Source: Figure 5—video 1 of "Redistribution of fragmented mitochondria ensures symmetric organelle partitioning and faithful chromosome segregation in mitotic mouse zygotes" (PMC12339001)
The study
The authors ask how Dynamin-related protein 1 (Drp1), a key regulator of mitochondrial fission, affects mitochondria and cell division in early mouse embryos. They remove the protein from fertilised one-cell embryos by Trim-Away: Trim21 mRNA and an anti-Drp1 antibody are injected, and the antibody-bound protein is degraded.

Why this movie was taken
To follow mitochondria and chromosomes together in a live Drp1-depleted zygote around the first embryonic division. No control embryo is shown in this file. Green is mt-GFP (mitochondria); red is H2B-mCherry (chromosomes/nuclear DNA). Left: both channels merged; right: H2B-mCherry alone, same embryo. Each frame is a spinning-disk confocal Z-projection of 10 sections 3.5 µm apart; stated interval 15 min. The printed clock (hours_minutes) is relative to the onset of nuclear envelope breakdown and runs from −03_00 to 03_00. No scale bar is visible in the frames supplied.

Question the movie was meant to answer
Without Drp1, how are mitochondria and chromosomes arranged over time, and how do they end up in the cells after division?

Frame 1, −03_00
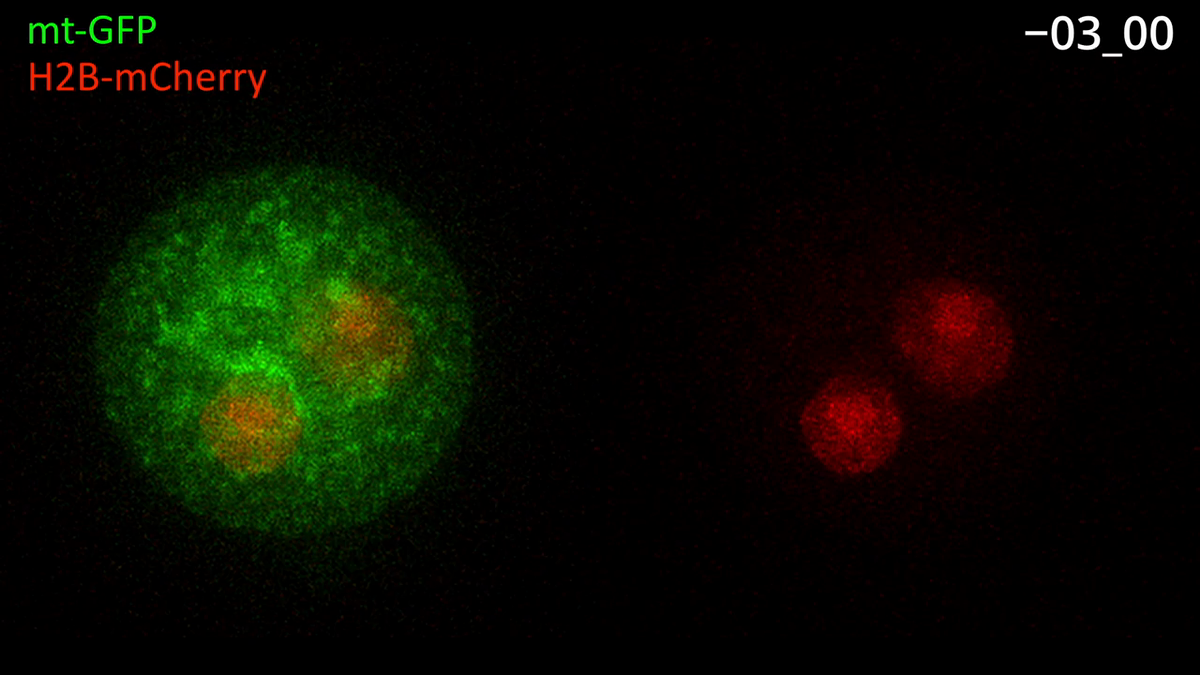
The mouse zygote still carries its two parental genomes in separate pronuclei, three hours before nuclear envelope breakdown, so it is probably in G2. H2B-mCherry fills two rounded, sharply bounded nuclei of unequal size, showing that both envelopes are intact and the chromatin has not condensed into chromosomes. The larger is probably paternal, as is usual in mouse. A denser H2B patch in each may be chromatin around nucleolar precursor bodies.

In normal zygotes the pronuclei move together near the cell centre and their envelopes break down. Each genome then builds its own spindle without centrioles, and the two spindles align side by side and separate both genomes in parallel (PMC8563290). Mitochondria, all inherited from the egg, are small and numerous. They must be partitioned between the two daughters, because embryos at this stage make little new mitochondrial mass. Drp1 assembles on the outer membrane and constricts it, keeping the organelles divided and dispersible; its removal tests whether that matters for partitioning and for division itself.

Here mt-GFP is already uneven: mitochondria form coarse clumps, concentrated on one side of the cytoplasm and against the smaller pronucleus where it faces the other. In a control zygote from the same study, mitochondria at this stage are fine-grained with only a thin rim around pronuclei that already abut. Both the clumps and the strip of cytoplasm between the pronuclei here therefore look abnormal, as expected if fission is impaired, although one embryo of each kind cannot settle it.

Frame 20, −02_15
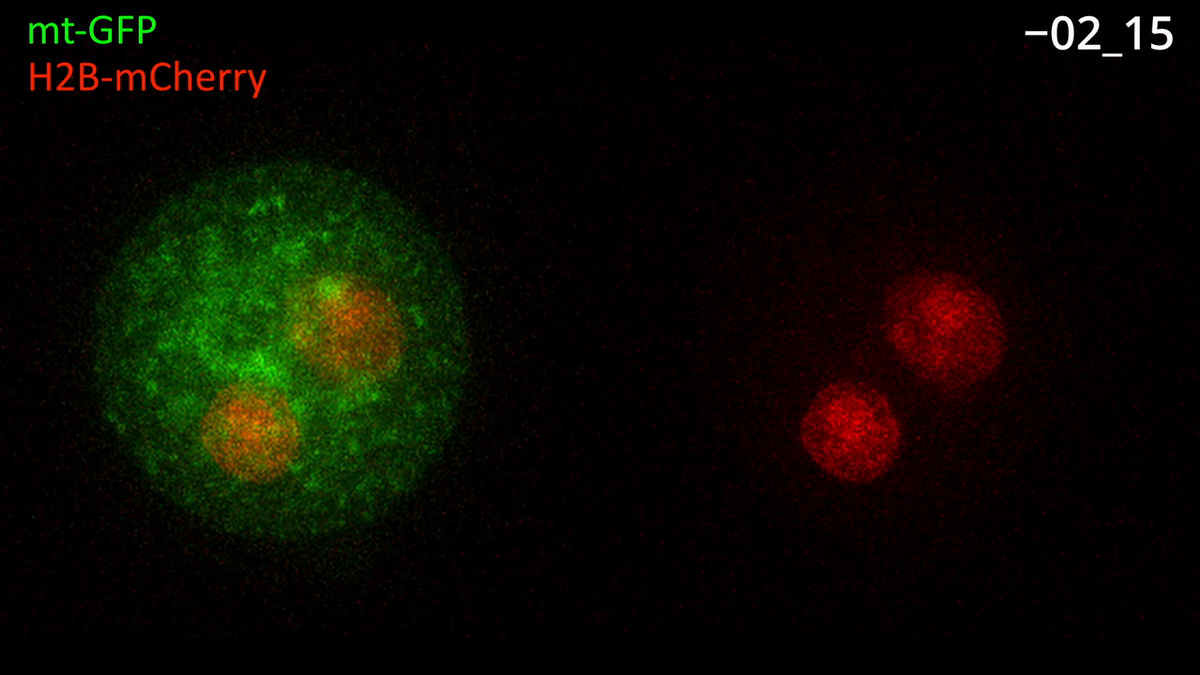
The zygote is still holding in interphase, probably G2. Both pronuclei keep sharp outlines, and H2B-mCherry shows no condensed threads, so the envelopes are intact and any chromosome condensation is too slight to resolve. The pronuclei have not come closer over these 45 minutes: a strip of cytoplasm still separates them. In normal mouse zygotes, actin- and microtubule-based transport brings them together over hours, so a pause this short says nothing about Drp1 loss.

The mitochondria separate into two behaviours. The mass between the pronuclei, and a patch overlapping the edge of the larger one, stay in place throughout, which suggests they are tethered to each other or to the nuclear surface, although the projection cannot show whether they touch it. Smaller clumps farther out shift and change shape between time points, so the cytoplasm is not frozen. Persistent clumping fits mitochondria that fail to divide and disperse, but individual organelles are not resolved here.

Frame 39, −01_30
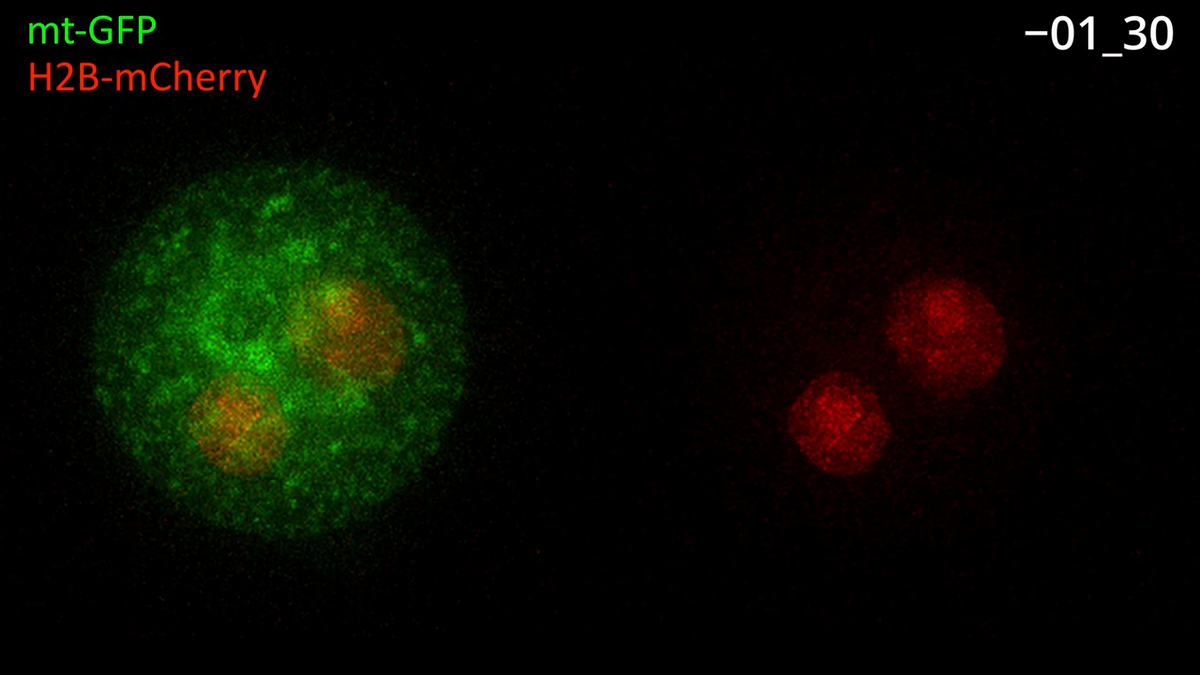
The zygote remains in interphase, with no sign yet of entry into mitosis 90 minutes before envelope breakdown. Both pronuclei keep smooth, sharp borders and H2B-mCherry shows no chromosome threads. The pronuclei are no closer together. The line joining them tilts slightly, mostly in the first 15 minutes, which may be the zygote rolling rather than directed transport. In the larger pronucleus, the dense H2B patch now stands out as a compact, rounded area, which could be chromatin gathering around a nucleolar precursor body or simply the nucleus turning.

The mitochondria keep their coarse arrangement. The mass between the pronuclei persists, and beside it clumps border a rounded, mitochondria-poor pocket of cytoplasm that was already visible earlier. Its persistence suggests that another organelle or structure, unlabelled here, occupies that space, or that the clumped mitochondria cannot spread into it. Stable clumping continues to fit lost fission, but without a control it remains only consistent with it.

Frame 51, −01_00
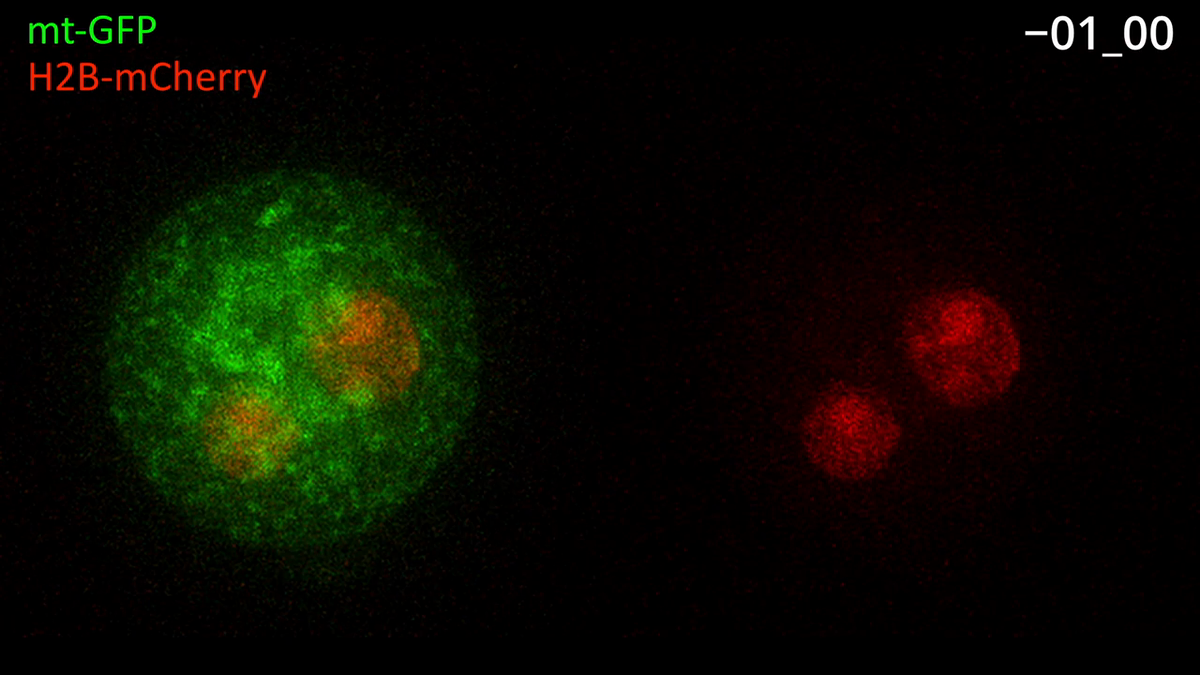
The zygote is still in interphase, probably late G2, an hour before envelope breakdown. Both pronuclei keep intact, sharp outlines and stay about the same distance apart; their joint shift follows the whole cell. In the larger pronucleus, H2B-mCherry becomes more uneven, with a dense region beside darker areas. This may be chromatin reorganising around nucleolar precursor bodies or early condensation, but nuclear rotation could look the same, and no chromosome threads are resolved.

The mitochondria rearrange locally without dispersing. A small clump appears inside the rounded pocket beside the pronuclei at −01_15, yet the pocket itself persists: its mitochondrial rim stays about 1.4 times as bright as its centre throughout, and the whole structure moves with the cell. Something may therefore still limit mitochondrial entry there, although the clump, unless it lies above or below the pocket, shows that exclusion is not complete. The accumulations between the pronuclei and at the inner edge of the larger one remain, so mitochondria here can shift while staying aggregated, as expected if fission is impaired.

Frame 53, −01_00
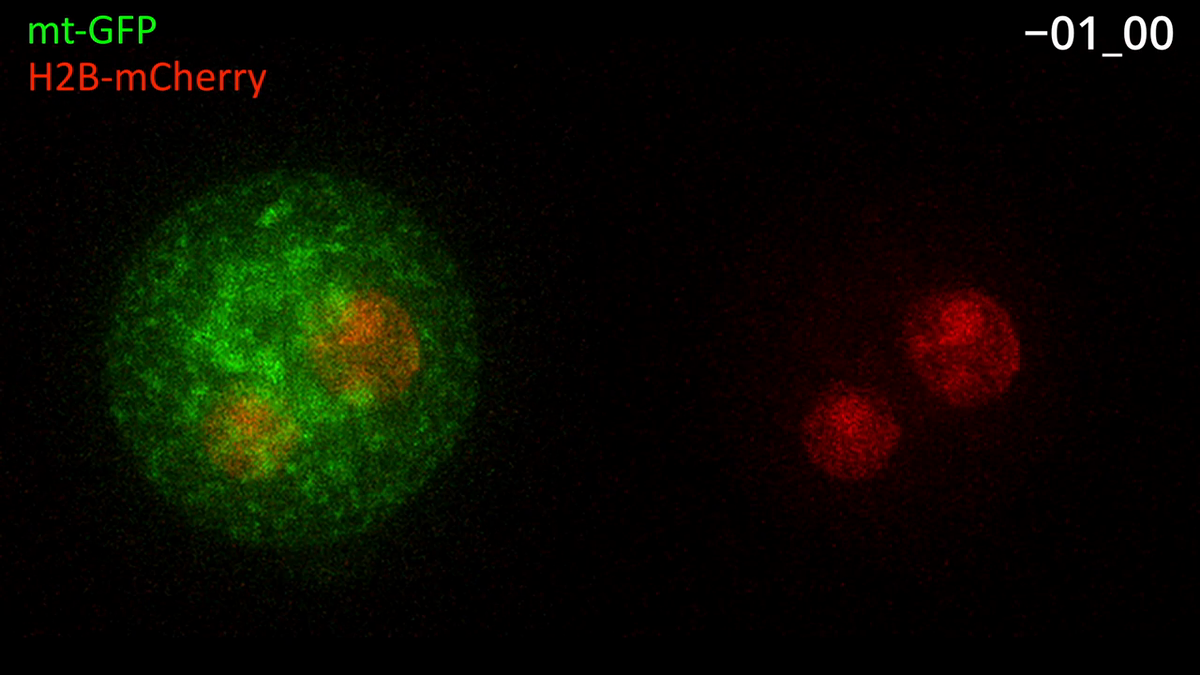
The zygote shows no change here because no biological time has passed: the clock still reads −01_00, so this is the same recorded time point held over several video frames. Both pronuclei, their uneven H2B-mCherry and every mitochondrial clump match the previous view, and the faint differences are no more than image noise. The stillness therefore says nothing about whether the mitochondria are tethered or the pronuclei have stalled.

The state of the system stands as before: a cell in interphase, probably late G2, with intact nuclear envelopes, no resolved chromosome threads, and mitochondria still aggregated between and beside the pronuclei an hour before envelope breakdown.

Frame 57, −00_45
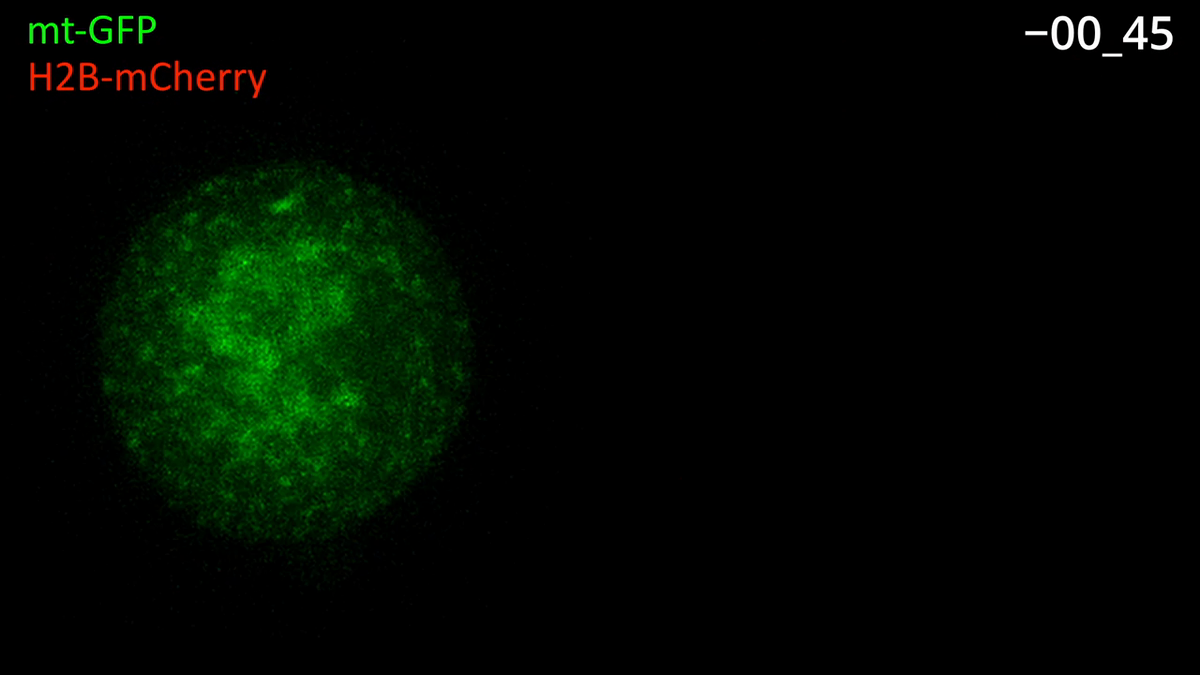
The zygote is probably still in late G2, but its nuclear state cannot be read at this time point. H2B-mCherry vanishes completely, including its background noise, so this is almost certainly a missing exposure and not loss of chromatin. Histone stays on DNA through envelope breakdown, which by the clock is still 45 minutes away. Whether the pronuclei moved or began condensing is therefore unknown.

The mitochondria remain aggregated. The central mass persists as a broad, branching accumulation, and isolated clumps near the cortex and beside the larger pronucleus's last position keep roughly their places. A mitochondria-poor area where that pronucleus lay suggests the nucleus still excludes them. Part of the mass still curves around the same dim pocket as before, so this is a lasting arrangement and not a new one. This continues to fit impaired fission without proving it; the overall dimmer mt-GFP may reflect imaging and should not be read as mitochondrial loss.

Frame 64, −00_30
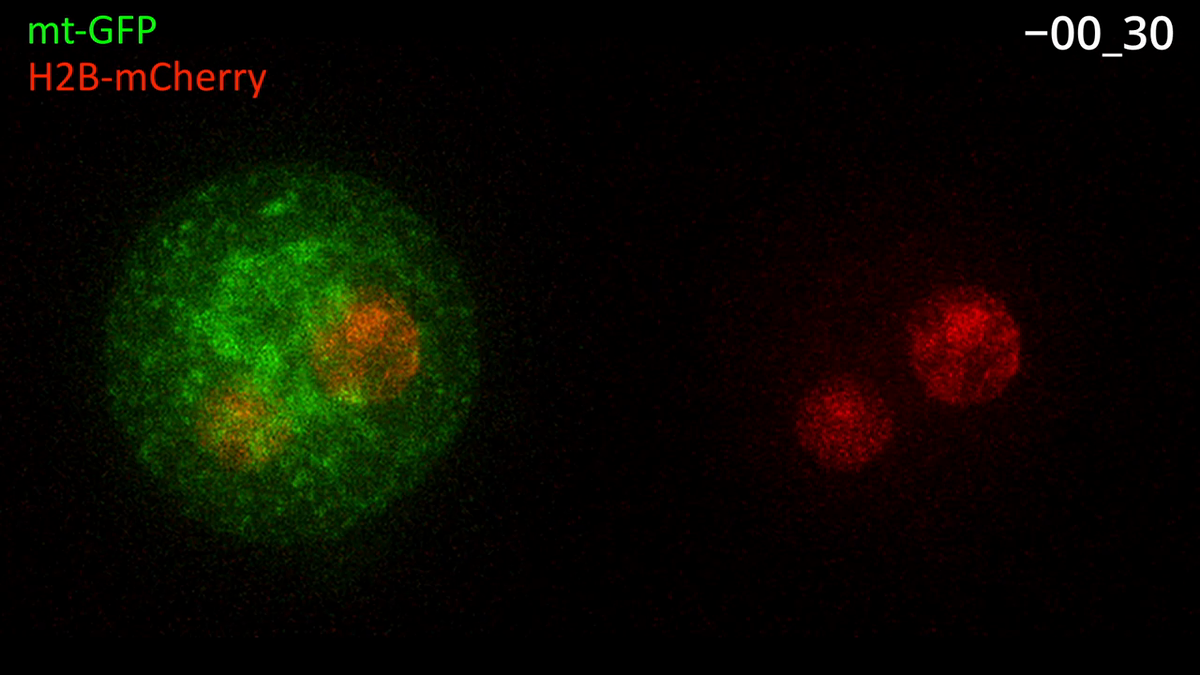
The zygote is probably nearing the end of G2, with both nuclear envelopes still intact 30 minutes before breakdown. H2B-mCherry is back in two rounded, sharply bounded pronuclei, confirming that its absence at −00_45 was a missing exposure. In the larger pronucleus, chromatin forms a coarse texture, with a dense patch, a brighter rim and darker gaps; the smaller one is more even. This could be early condensation, starting sooner in one parental genome, but gaps left by nucleolar precursor bodies could look similar, and no separate chromosomes are resolved. The smaller pronucleus now gives only about half the H2B-mCherry signal of the larger, after matching it closely at −02_15. Its outline has barely shrunk, so it has probably sunk partly out of the imaged depth as the zygote rolled, and its smoother look could partly reflect that. The pronuclei remain apart.

The mitochondria stay aggregated as mitosis approaches. The central mass still curves around a dimmer area, and a clump persists at the larger pronucleus's edge, on the side nearer the smaller one. The elongated clump near the cortex barely moves. These aggregates therefore last across time points without dispersing, consistent with lost fission. The recovered mt-GFP brightness supports an imaging cause for the earlier dimming.

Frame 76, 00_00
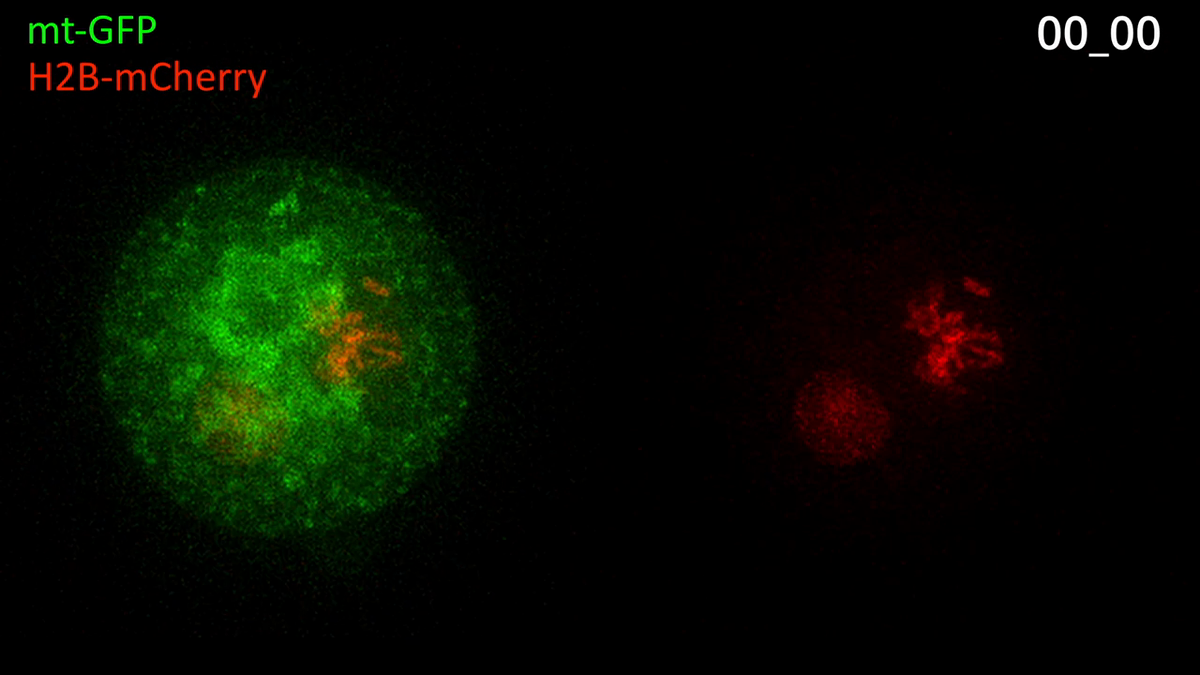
The zygote enters mitosis, but only one parental genome visibly does so. In the larger pronucleus, chromatin coarsens into clumps around dark gaps at −00_15; by 00_00 it has condensed into separate rod-like chromosomes, one lying apart, and the round nuclear outline is gone, as expected when Cdk1 disassembles the lamina. This makes early condensation the better reading of the texture at −00_30, when this pronucleus was probably already in prophase.

The smaller pronucleus stays round and evenly filled with H2B-mCherry, so it probably remains enclosed and uncondensed. A lag is not in itself abnormal: in a control zygote from the same study, one genome is likewise ahead of the other at this time, although there the pronuclei abut. Bovine pronuclei also often break down a few minutes apart (PMC8563290).

The mitochondria remain aggregated. A clearer ring around the dim pocket lies to one side of the line joining the nuclei, and mitochondria also fill the space between them, bordering the chromosomes' inner side. They have not filled the area vacated by the larger pronucleus. The aggregate could be keeping the genomes apart, but this is only positional evidence.

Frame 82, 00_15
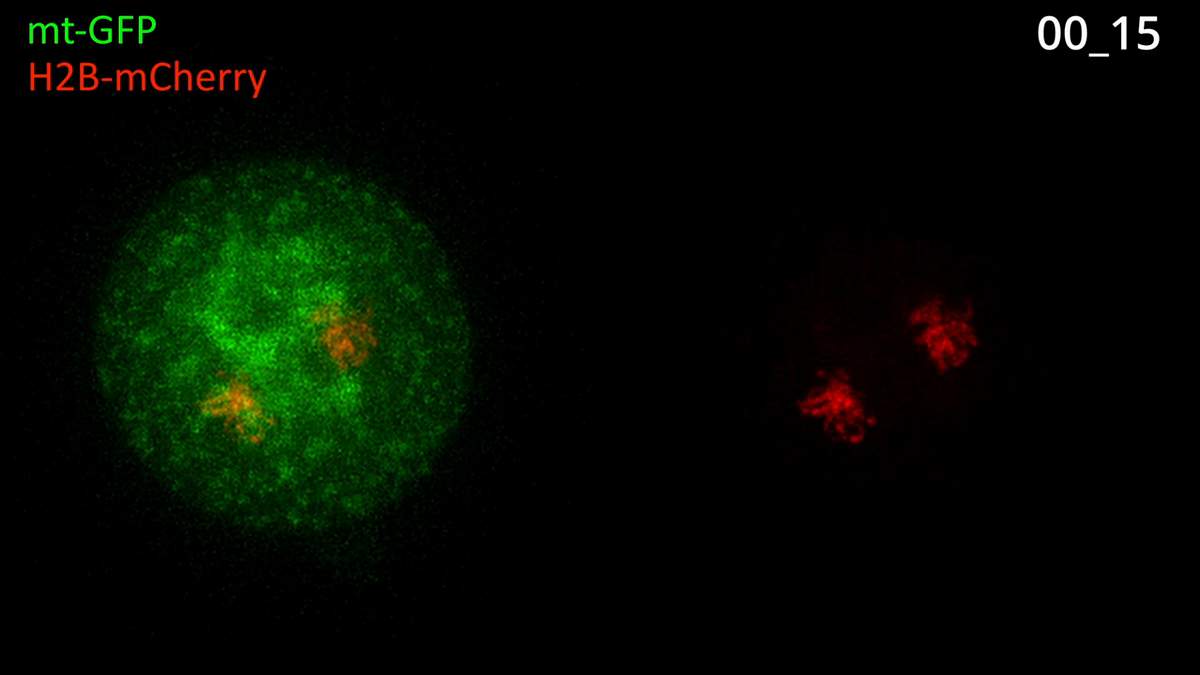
The zygote now has both parental genomes in mitosis. Within 15 minutes the smaller pronucleus has lost its round outline and its H2B-mCherry has condensed into looped threads, presumably as Cdk1 activity drove condensin loading and envelope breakdown there too. The lag was therefore short, a sampling interval or so, and the two nuclei answered the same mitotic signal despite their separation.

The first chromosome set has drawn into a tighter cluster, and the lone chromosome is no longer seen apart. Microtubules assembling around it have probably gathered it in, although spindles are unlabelled.

The two sets remain about as far apart as the pronuclei were. Normal mouse zygotes also build a separate spindle around each genome at first, so two groups are not yet abnormal, but those spindles then align into what looks like one metaphase plate, with the genomes still side by side (PMC8563290). Mitochondria still lie between the sets, and the ring beside the line joining them is intact: the whole cell is slightly dimmer, but the rim stands out from its dim centre at least as strongly as at 00_00, about 1.5 to 1. Envelope breakdown has therefore not loosened the aggregate.

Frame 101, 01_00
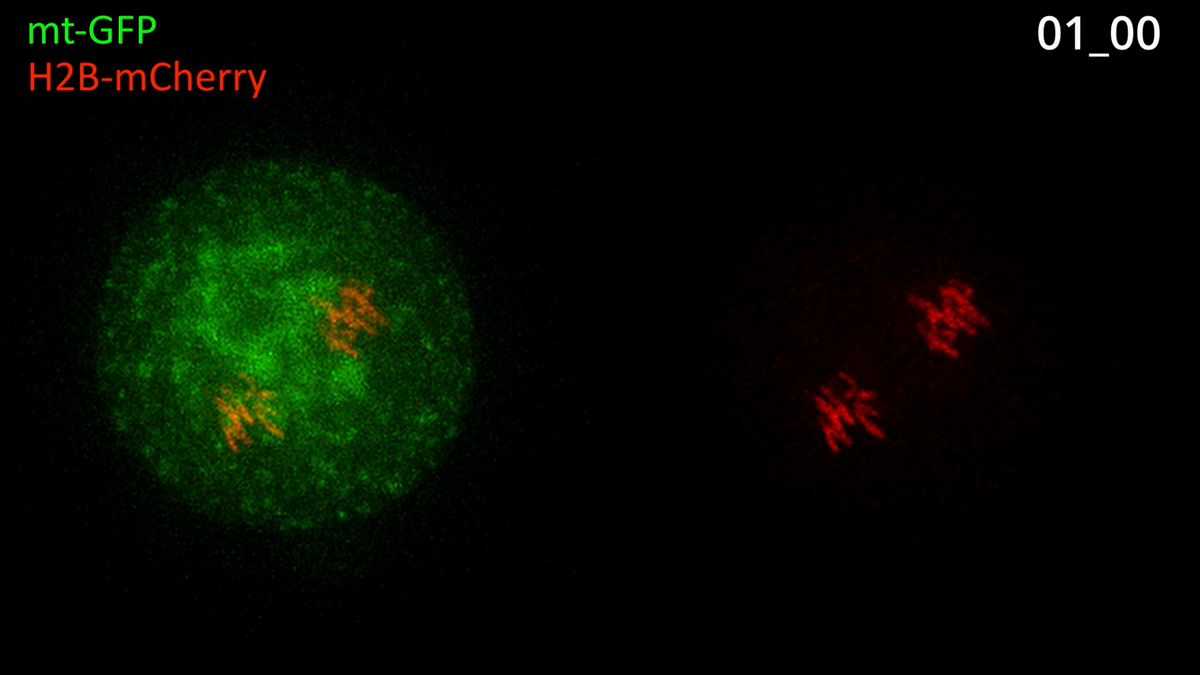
The zygote progresses through prometaphase with its two genomes still apart. In both sets, H2B-mCherry resolves from a tangle into distinct rods by 00_30, when one rod still sticks out of the earlier-condensing set, to be drawn in by 00_45. The rods lie roughly parallel within each set by 00_45 and look shorter by 01_00, as expected with continuing condensation. Parallel alignment suggests that each set is organised by its own microtubule array, probably a separate spindle, though tubulin is unlabelled. Neither set forms a tight metaphase plate.

The sets do not approach each other over these 45 minutes. In a control zygote from the same study the two sets touch by about 00_40 and form one plate by 01_00, so the separation now looks abnormal rather than a passing stage. Loss of Drp1 does not always cause it, since another Drp1-depleted zygote joined its sets by 01_00.

The mitochondria still occupy the space between and beside the sets, with the ring around its dim centre retained to one side and a discrete clump near one set. The aggregate may obstruct spindle joining, but the initial distance between the pronuclei could explain the failure too.

